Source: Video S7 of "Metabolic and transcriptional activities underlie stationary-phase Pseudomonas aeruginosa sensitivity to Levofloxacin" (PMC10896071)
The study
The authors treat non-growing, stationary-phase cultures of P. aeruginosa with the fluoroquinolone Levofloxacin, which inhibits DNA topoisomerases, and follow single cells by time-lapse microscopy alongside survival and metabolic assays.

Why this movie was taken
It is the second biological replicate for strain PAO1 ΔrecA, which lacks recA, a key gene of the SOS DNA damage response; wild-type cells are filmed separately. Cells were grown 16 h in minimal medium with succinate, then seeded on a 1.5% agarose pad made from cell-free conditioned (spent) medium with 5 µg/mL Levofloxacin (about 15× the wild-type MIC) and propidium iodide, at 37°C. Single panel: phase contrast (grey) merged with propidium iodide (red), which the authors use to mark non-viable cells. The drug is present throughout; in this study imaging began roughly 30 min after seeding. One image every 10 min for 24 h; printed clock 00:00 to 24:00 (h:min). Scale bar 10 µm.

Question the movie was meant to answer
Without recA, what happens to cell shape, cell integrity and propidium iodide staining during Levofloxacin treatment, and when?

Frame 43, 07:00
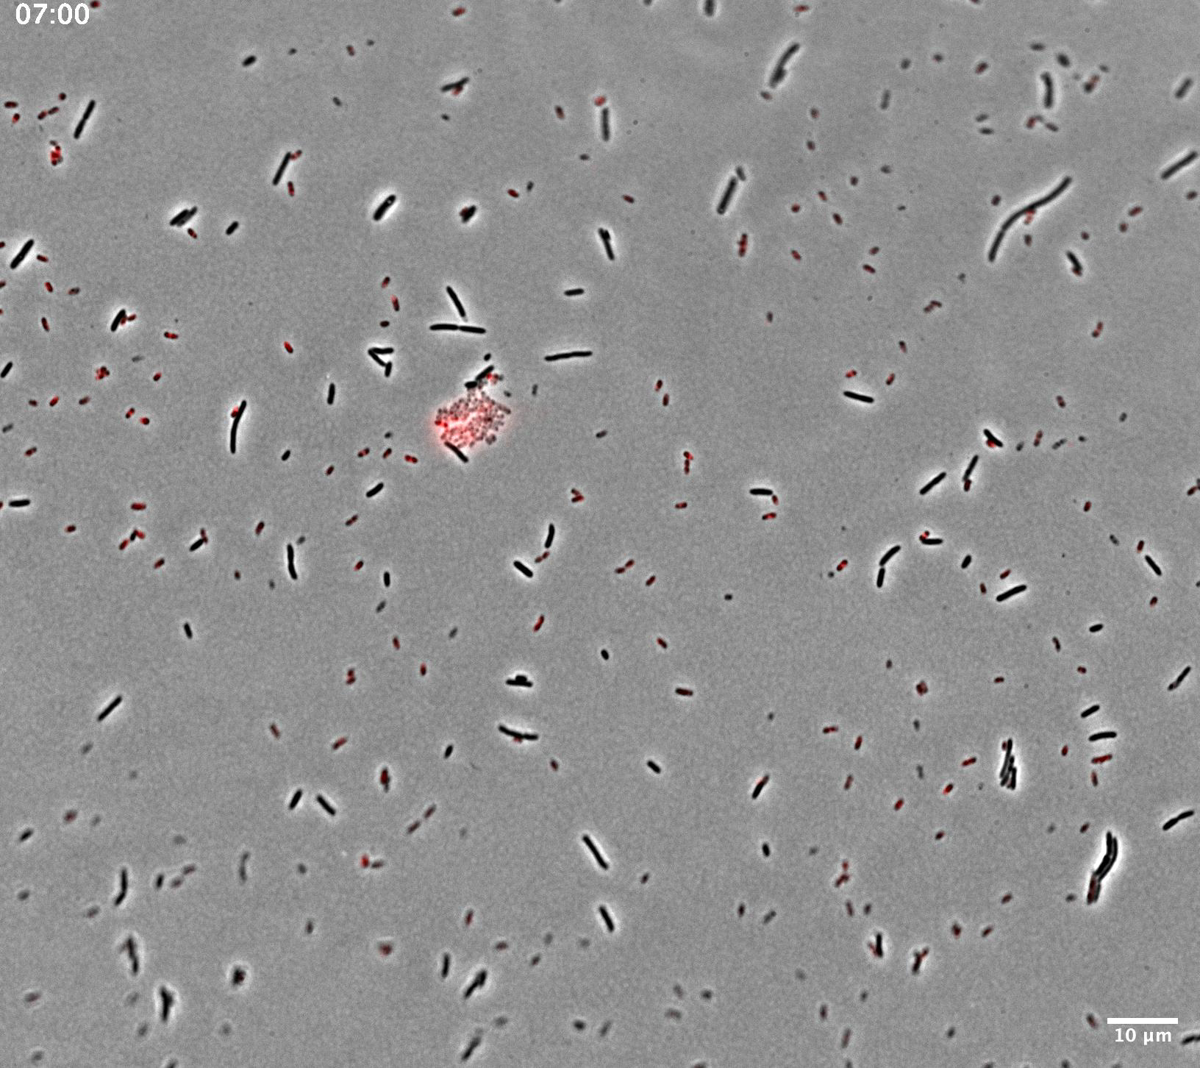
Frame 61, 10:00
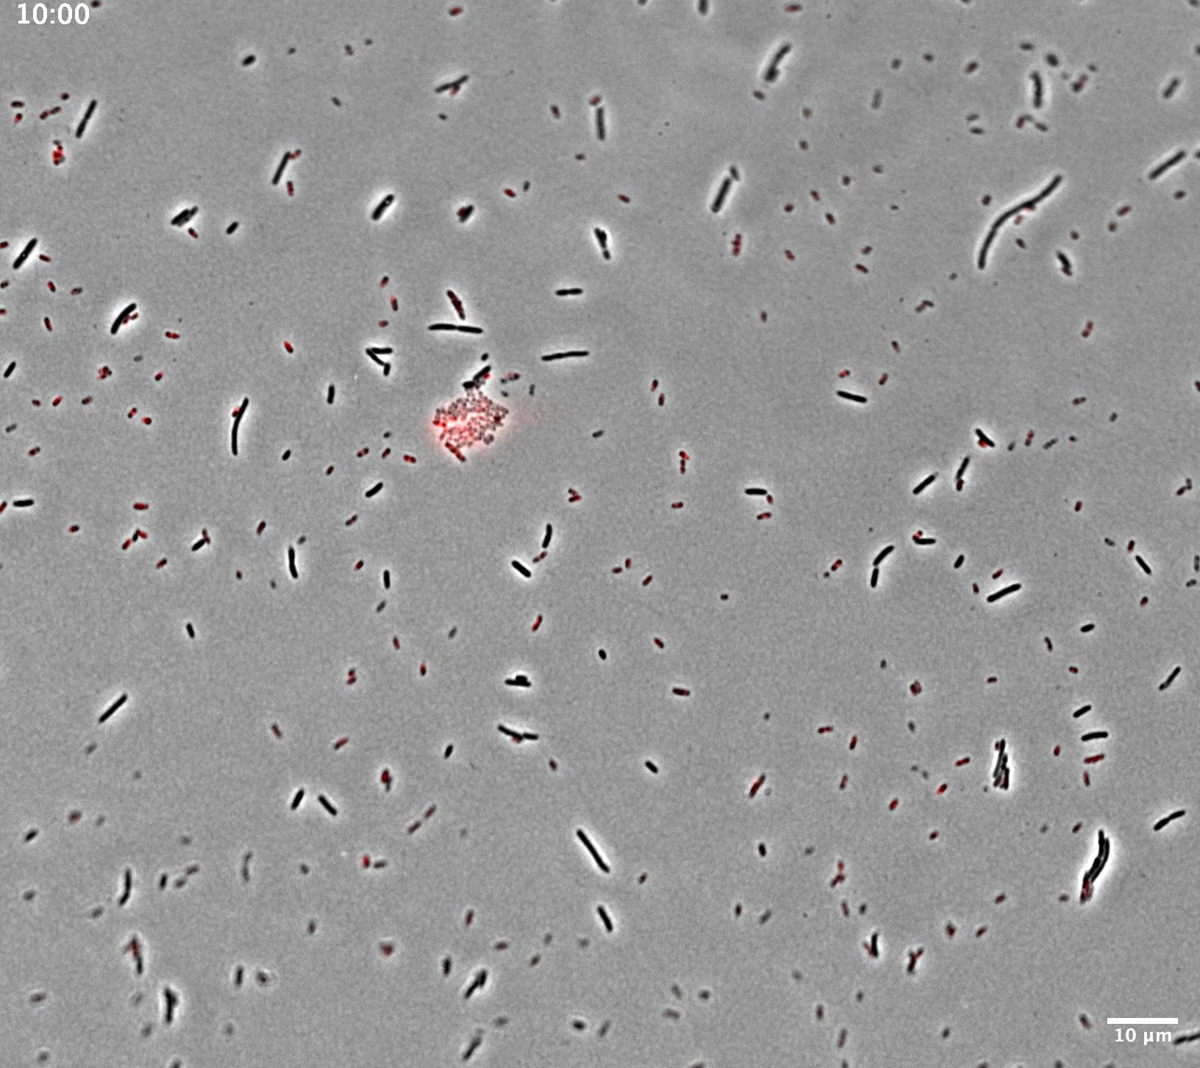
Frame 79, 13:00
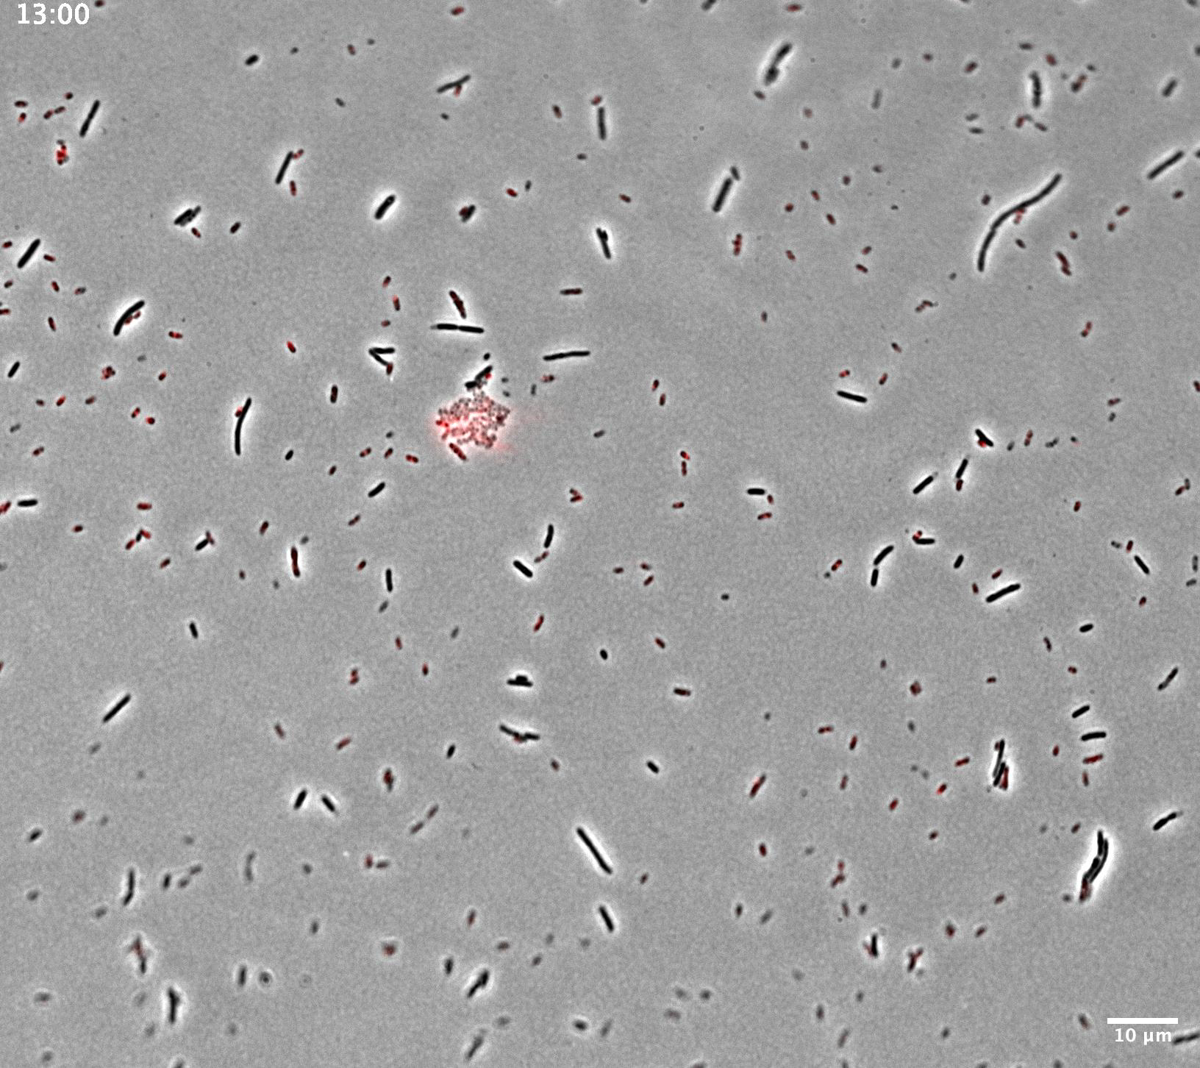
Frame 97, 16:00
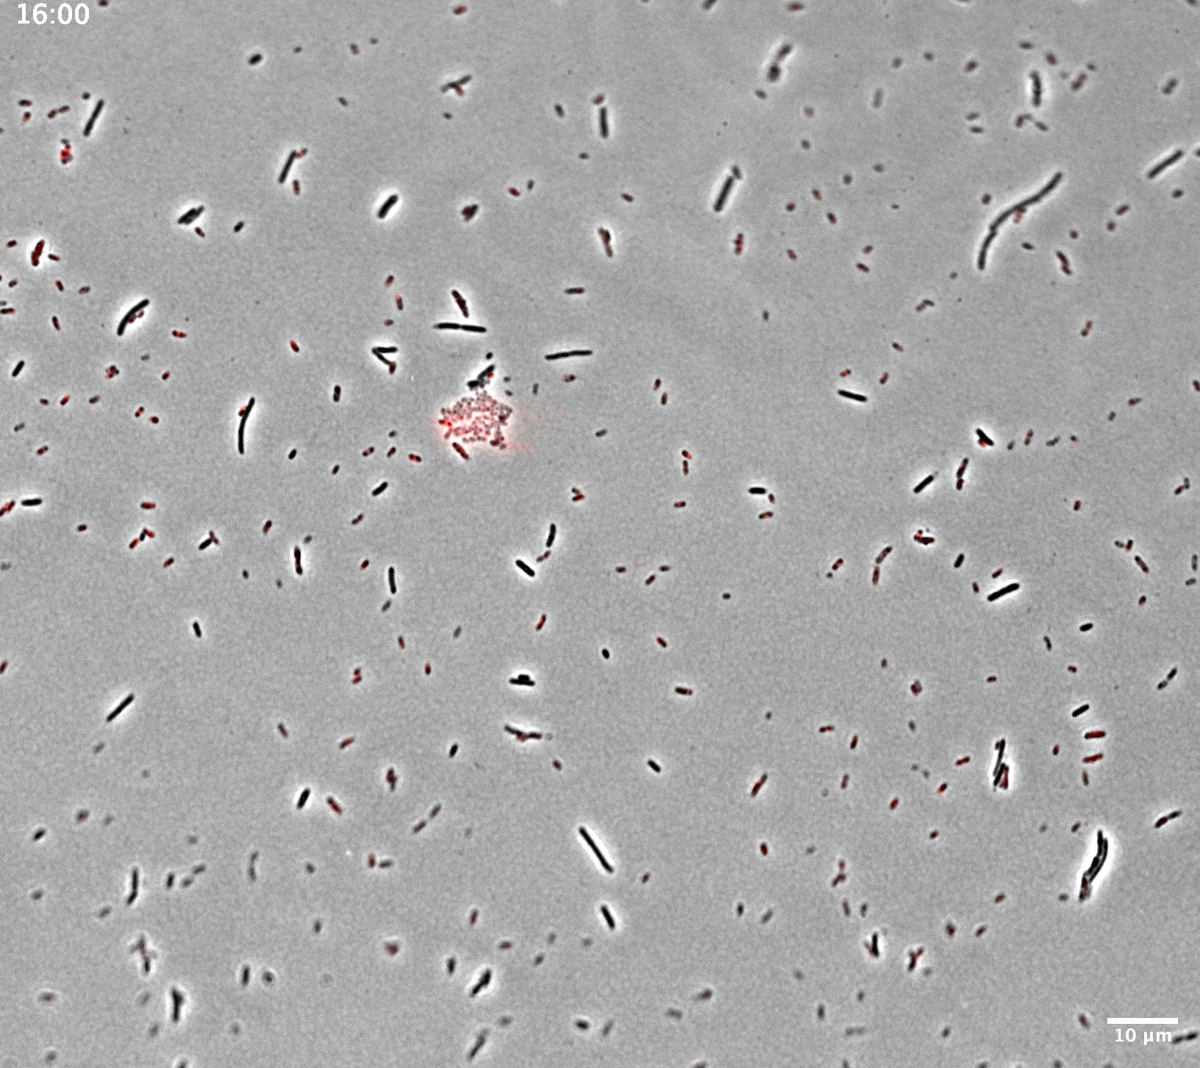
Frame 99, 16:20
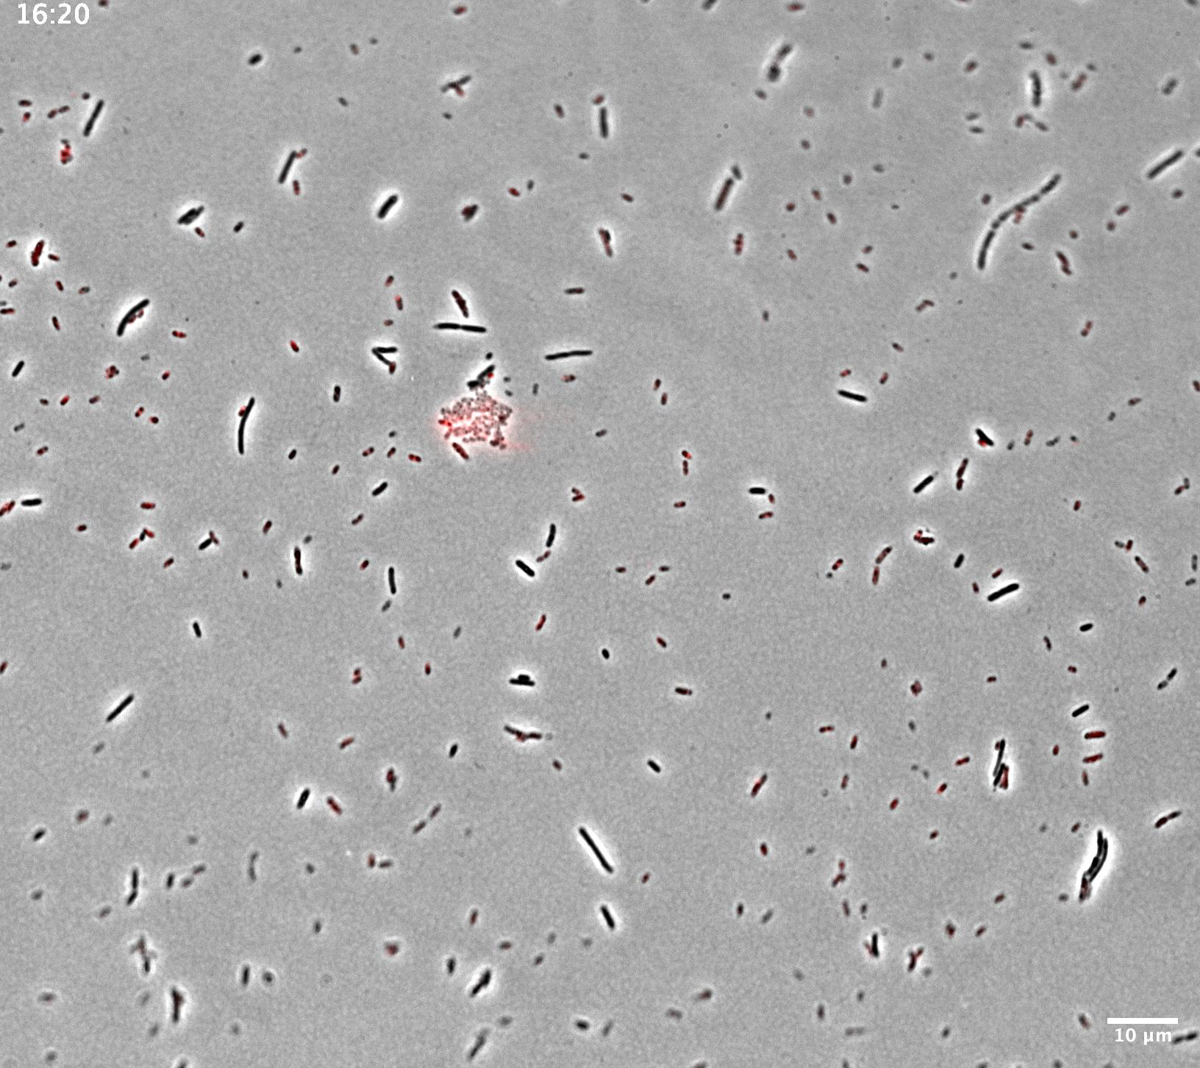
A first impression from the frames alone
Cytoplasm draws back from one pole, refills the wall, and only then does dye enter. Frames: in several cells the dense body shortens inside a wall that keeps its length, sometimes for two hours. It then returns to full or nearly full length, and propidium iodide follows within tens of minutes or appears together with the refilling. The order repeats at very different times. Inference: a two-step failure. First comes loss of osmolytes and water with a still-closed inner membrane. Then the membrane becomes permeable to small solutes, water returns, and a larger opening lets the dye through. Refilling would mark the irreversible step earlier than the dye does. The background does not predict this for a topoisomerase inhibitor.

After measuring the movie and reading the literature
Dying bacteria shrink, suddenly refill, then stain
In one film of drug-treated Pseudomonas lacking recA, 11 of 19 measured rods that took up the dead-cell dye first shrank and then suddenly lengthened back (up to 3 of the 11 are doubtful by eye), and dye was first seen with that step in 2 and 20 to 90 minutes after it in 9.

A rod-shaped bacterium has a stiff wall and, inside it, a membrane-bound body that looks black in phase contrast. In this film of non-growing Pseudomonas without recA under Levofloxacin, many elongated rods do not burst. The black body pulls back from one end, leaving a pale tip where the wall still stands. The rod above the clump stays so for about two hours, then fills the wall and turns red in the same frame. Other named cells do the same at other times, several with full-length, unstained frames between refilling and dye. The observation is real.

It is not universal. Eight of 19 measured cells stained with no step above 8%, and in two of seven stepped cells in other films faint dye came first. Nor can the mechanism be tested here: there is no membrane marker, no voltage dye, no drug-free film, ten-minute spacing, and a clipped dye display.

What the counts support: 11 of 19 stainers lengthened suddenly just before dye onset, against none of 88 control windows; up to three of the 11 are doubtful by eye. The lowest detectable dye came with the step in two and 2-9 frames later in nine. One rod scored unstained refilled at 23:00 and reddened in the last two frames; another retracted around 09:00, never refilled and never stained.

The second ΔrecA PAO1 replicate shows it in three of four stainers, PA14 ΔrecA in two of eight, and wild type weakly in two of eleven. Over four films, 18 of 42 stainers had the step: dye after in 13, same frame in three, before in two.

The likely physics, inferred, is osmotic. Retraction needs a membrane that still holds solutes apart; sudden refilling fits collapse of that barrier to small solutes. Whether dye then needs a second, larger opening or only more time is undecided, so the two-step reading is partly supported. Calling refilling the irreversible step is also an inference, since no cell was tested for recovery.

The source paper scores intact, lysed and dye-positive cells at six times; its Fig 3 and the passages read do not describe this. The nearest opened paper finds fluoroquinolone-induced condensation in E. coli, but with dye entering during contraction. With LL-37, cells shrink further at dye entry. What is left as new is the refill and its usual order. Older single-cell peptide and starvation work, recalled from memory, could not be checked.

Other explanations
One lesion, slow dye (0.3): refilling and dye entry use the same hole, propidium being slower or below the display floor. For: lags mostly 0-3 frames; faint ramps after the step in (331,394), (881,577), S6 (705,803). Against: (326,805), (110,708), (761,491) show no detectable dye for two frames, then reach half-maximum in the frame of onset. Same stage 1 and refilling; differs only in one versus two permeability steps.
Recovery attempt (0.05): the cell actively regains osmolytes and then dies. Against: refill within one frame; no clear refilled cell seen to stay unstained, though only 7 unstained cells were viewed in this film.
Pad osmolarity change or evaporation (0.08): may favour retraction. Against: cells retract and refill at unrelated times (about f51 to f139 across films) while neighbours do not change; humidifying lid.
Focus or registration artefact (<0.02): excluded in raw crops.
Drug-specificity untested: starvation, light or dye exposure could kill this way.

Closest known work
Nearest, PMC8055701 (opened): ciprofloxacin or kanamycin on log-phase E. coli; irreversible cytoplasmic condensation with loss of turgor. Same: fluoroquinolone, contracted dense cytoplasm. Differs: SYTOX Blue rises during ciprofloxacin condensation, whereas here contracted cells exclude dye for up to hours; less condensation in stationary cells; no refill in the passages read. Left as new: the refill and its order before or with dye.
PMC5509375 (opened): LL-37 on E. coli; shrinkage at outer-membrane opening, further shrinkage when the inner membrane admits Sytox. Same: staged failure read by length. Differs: opposite length change at dye entry, peptide, minutes.
PMC8858994 (opened): stationary E. coli ΔdnaK, cycles of expansion and shrinking on regrowth, not linked to dye.
PMC8386018 (abstract only): plasmolysis at the cell tip in mlaE/nlpI mutants.
From memory, not found by search: single-cell melittin and cecropin work and starvation-induced cytoplasmic shrinkage in E. coli, which could hold a closer precedent.

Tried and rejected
Alignment by summed frame-to-frame shifts drifted and gave false area losses; replaced by affine centroid matching. Area in fixed outlines was corrupted by brief stage jumps; long-axis kymographs with a median filter used instead. Loss of phase darkness as a general earlier marker failed: the fade mostly coincided with or followed dye, or was near noise in black-clipped cells. The looser cell set gave a weaker contrast, 13/30 against 2/75. Searches found no retraction-refill-dye sequence.

